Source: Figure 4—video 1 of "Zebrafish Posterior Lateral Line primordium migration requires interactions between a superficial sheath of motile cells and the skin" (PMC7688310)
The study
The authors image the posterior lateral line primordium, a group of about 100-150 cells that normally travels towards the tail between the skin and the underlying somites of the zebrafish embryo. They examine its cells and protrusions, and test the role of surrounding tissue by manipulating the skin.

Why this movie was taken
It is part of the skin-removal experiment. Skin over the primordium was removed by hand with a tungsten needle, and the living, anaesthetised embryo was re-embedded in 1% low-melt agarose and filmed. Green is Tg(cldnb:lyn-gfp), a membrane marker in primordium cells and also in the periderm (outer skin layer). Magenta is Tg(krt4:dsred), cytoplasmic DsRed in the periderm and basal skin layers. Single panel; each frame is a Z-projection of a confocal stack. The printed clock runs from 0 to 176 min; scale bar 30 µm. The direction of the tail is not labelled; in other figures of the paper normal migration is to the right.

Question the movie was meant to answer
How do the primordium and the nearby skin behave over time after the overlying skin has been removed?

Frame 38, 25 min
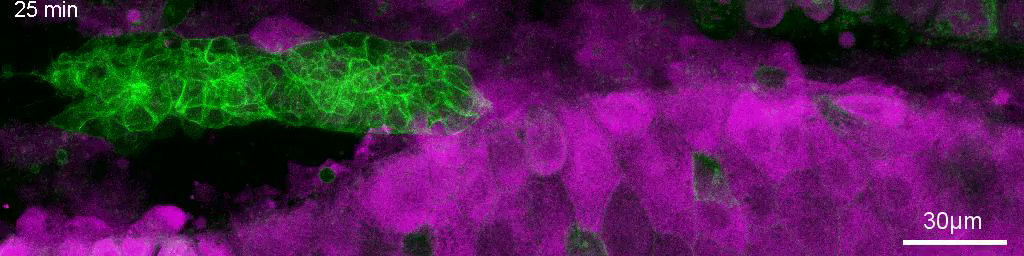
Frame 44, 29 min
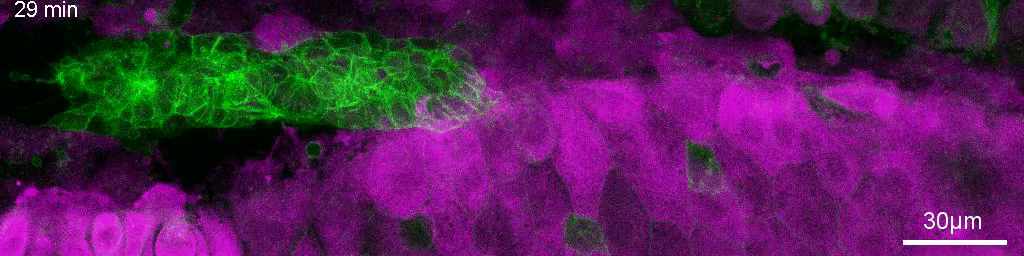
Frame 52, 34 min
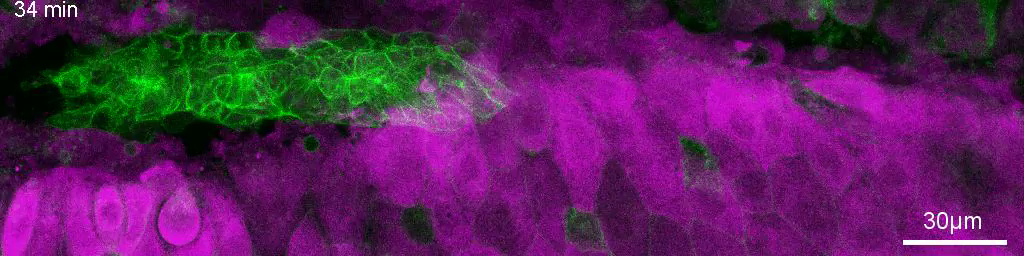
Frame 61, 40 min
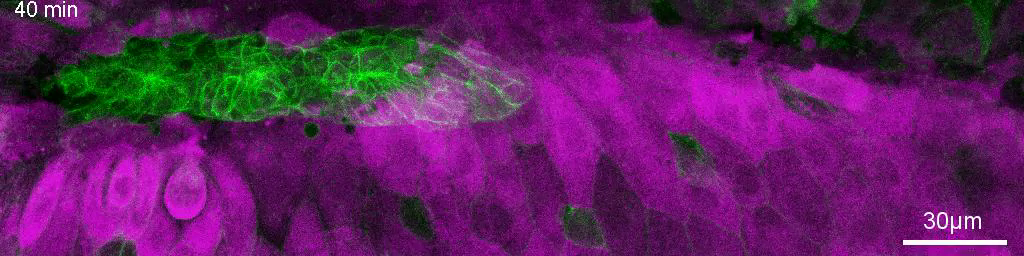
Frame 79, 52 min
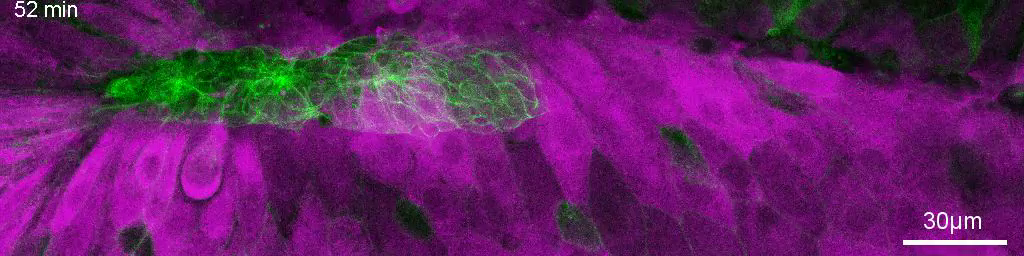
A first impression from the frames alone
Migration restarts at the first skin-contacted end, and uncovered rosettes then join in. The frames show that the primordium makes no net progress for about 20 min. Its blunt front tapers only after DsRed-positive skin meets it broadly (about 23-25 min). By 40-52 min all three foci advance together, although strong DsRed lies only over the front. Uncovered cells therefore need not be covered themselves to move. Covered front cells probably tow them through cell contacts, but grip from below is equally possible. Partial, graded cover within one embryo is a natural experiment on whether skin is needed locally or only by leaders.

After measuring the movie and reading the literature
Bare rear moves early, but so does skin
In one zebrafish embryo, a stalled group of migrating cells began moving tailward while its middle and rear were still bare of skin, but the wound skin beside the rear moved the same way at a similar speed, so it is not known whether the front pulled those cells, they drove themselves, or the closing wound carried them.

First, what is missing. The claim that covered front cells tow bare ones needs skin to return over only one end, a condition where it never returns, depth sections and more embryos. None is available here. The one other healing movie that could be tested came out against it: covered cells resumed, bare superficial cells did not, though it samples only the uppermost plane.

The reader's observation does hold in this embryo. The primordium stalls for about 20 min, including a small backward settling shift. Skin reaches its lower front corner at 18-22 min, and the front tapers soon after. By 40-46 min all sampled bare patches in the middle (93 of 93) and rear (106 of 106) move tailward, against 17 of 165 and 2 of 168 at 8-16 min. These are overlapping patches of a single primordium. Skin covers only 3-5% of the two rear quarters at 40 min. It covers the middle rosette at 60 min and the rear one at 86 min, and neither speeds up then.

Why they move is unresolved. Skin and debris beside the rear move tailward at nearly its speed (0.82 and 0.89 against 0.82 um/min at 36-40 min). The rear may therefore be carried by the closing wound, or may drag loose tissue along. Only the middle outruns its neighbours, by about 0.2 um/min, so it alone hints at movement passed on inside the primordium. That is one rosette in one embryo, and tissue already touches its upper flank.

Other results also speak against simple towing. Bare rear tissue moves faster than covered front tissue. Middle and rear creep forward from 16-24 min, around or before broad front contact, and only the middle rosette's onset, about 28 min, is well timed. Stretching by 12 um then shortening fits towing but also compression from behind. Grip from below remains possible: basal protrusions regain direction after healing, but in Matrigel that recovery does not rescue migration.

The paper already reports stall, front reshaping and recovery. Its per-cell comparison, 28 cells in three embryos, split at local cover, favours a local need for skin. Averaging may hide late bare movement: here it gives 0.2 um/min overall but 0.4-0.5 just before cover. Front cells rescuing a group is known from receptor mutants. What is left as new is narrow: in one embryo, bare tissue moved before skin covered it, cause untested.

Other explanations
1) Carriage or push by the closing wound, about 0.35 as main cause for the rear, 0.2 for the middle. For: matched speed and direction above and below the rear from 36 min, and upper tissue turning tailward at 20-28 min as the rear and middle do; skin meets the trailing end at about 40 min. Against: mid outruns its neighbours; front skin moves the other way. The primordium could also be dragging loose tissue, so direction of cause is open.
2) Own grip from below, about 0.25. For: Fig 6M, basal protrusions regain direction after healing, in cells not touching skin; rear-pushing model. Against: Fig 6M is after healing, not during bare movement; Fig 7 shows basal direction recovering in Matrigel without migration being rescued.
3) Local flank contact is enough, about 0.15. For: thin DsRed reaches the rear lower flank at about 36 min and its upper flank signal rises at about 30 min. Against: the mid focus starts at about 28 min with dark lower flank until about 36 min; its upper flank bears DsRed tissue throughout (DsRed 32-42, unchanged), so it is not free of contact on both sides.
4) Time-dependent recovery unrelated to contact, about 0.1. For: slow acceleration of mid from 16-20 min. Against: text says unhealed large wounds do not resume.
5) Drift or projection artefact, under 0.1 for 36-60 min: neighbouring regions move in opposite directions, but there is no fixed internal landmark, and a skin cell with little DsRed could overlie bare-looking tissue.

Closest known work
Nearest opened: PMC7688310 (source): same restart on skin contact. What is left as new is only that, in one embryo, bare middle and rear tissue moves tailward before cover.
PMC6107837 (opened, review): reports that wild-type cells at the front of cxcr4b-mutant primordia rescue migration (Haas and Gilmour 2006, original not opened); same idea that front cells restore the group, different defect.
PMC13286361 (opened): rear-generated pushing that needs an extended leading region; cites highest stress in the rear-to-middle; supports a rival; no skin removal in passages read.
PMC13405218 (opened): front/rear speed differences stretch or compress the primordium; mechanical coupling precedent. PMC12190344 is its preprint (search abstract only).

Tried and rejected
My first draft took opposite skin flow near the front as enough to exclude carriage; measuring skin beside the rear showed it moves with the rear, so the towing and group-restart readings were lowered. Debris landmarks converge with the wound and cannot serve as a fixed reference. Clean front-to-rear wave: not supported, early mid and rear creep. Rear, tip and front onset fits: window-dependent. Repeat in fig5-video2: failed. Searches did not return Yamaguchi 2022, Dalle Nogare 2014, Colak-Champollion 2019 or Haas and Gilmour 2006.

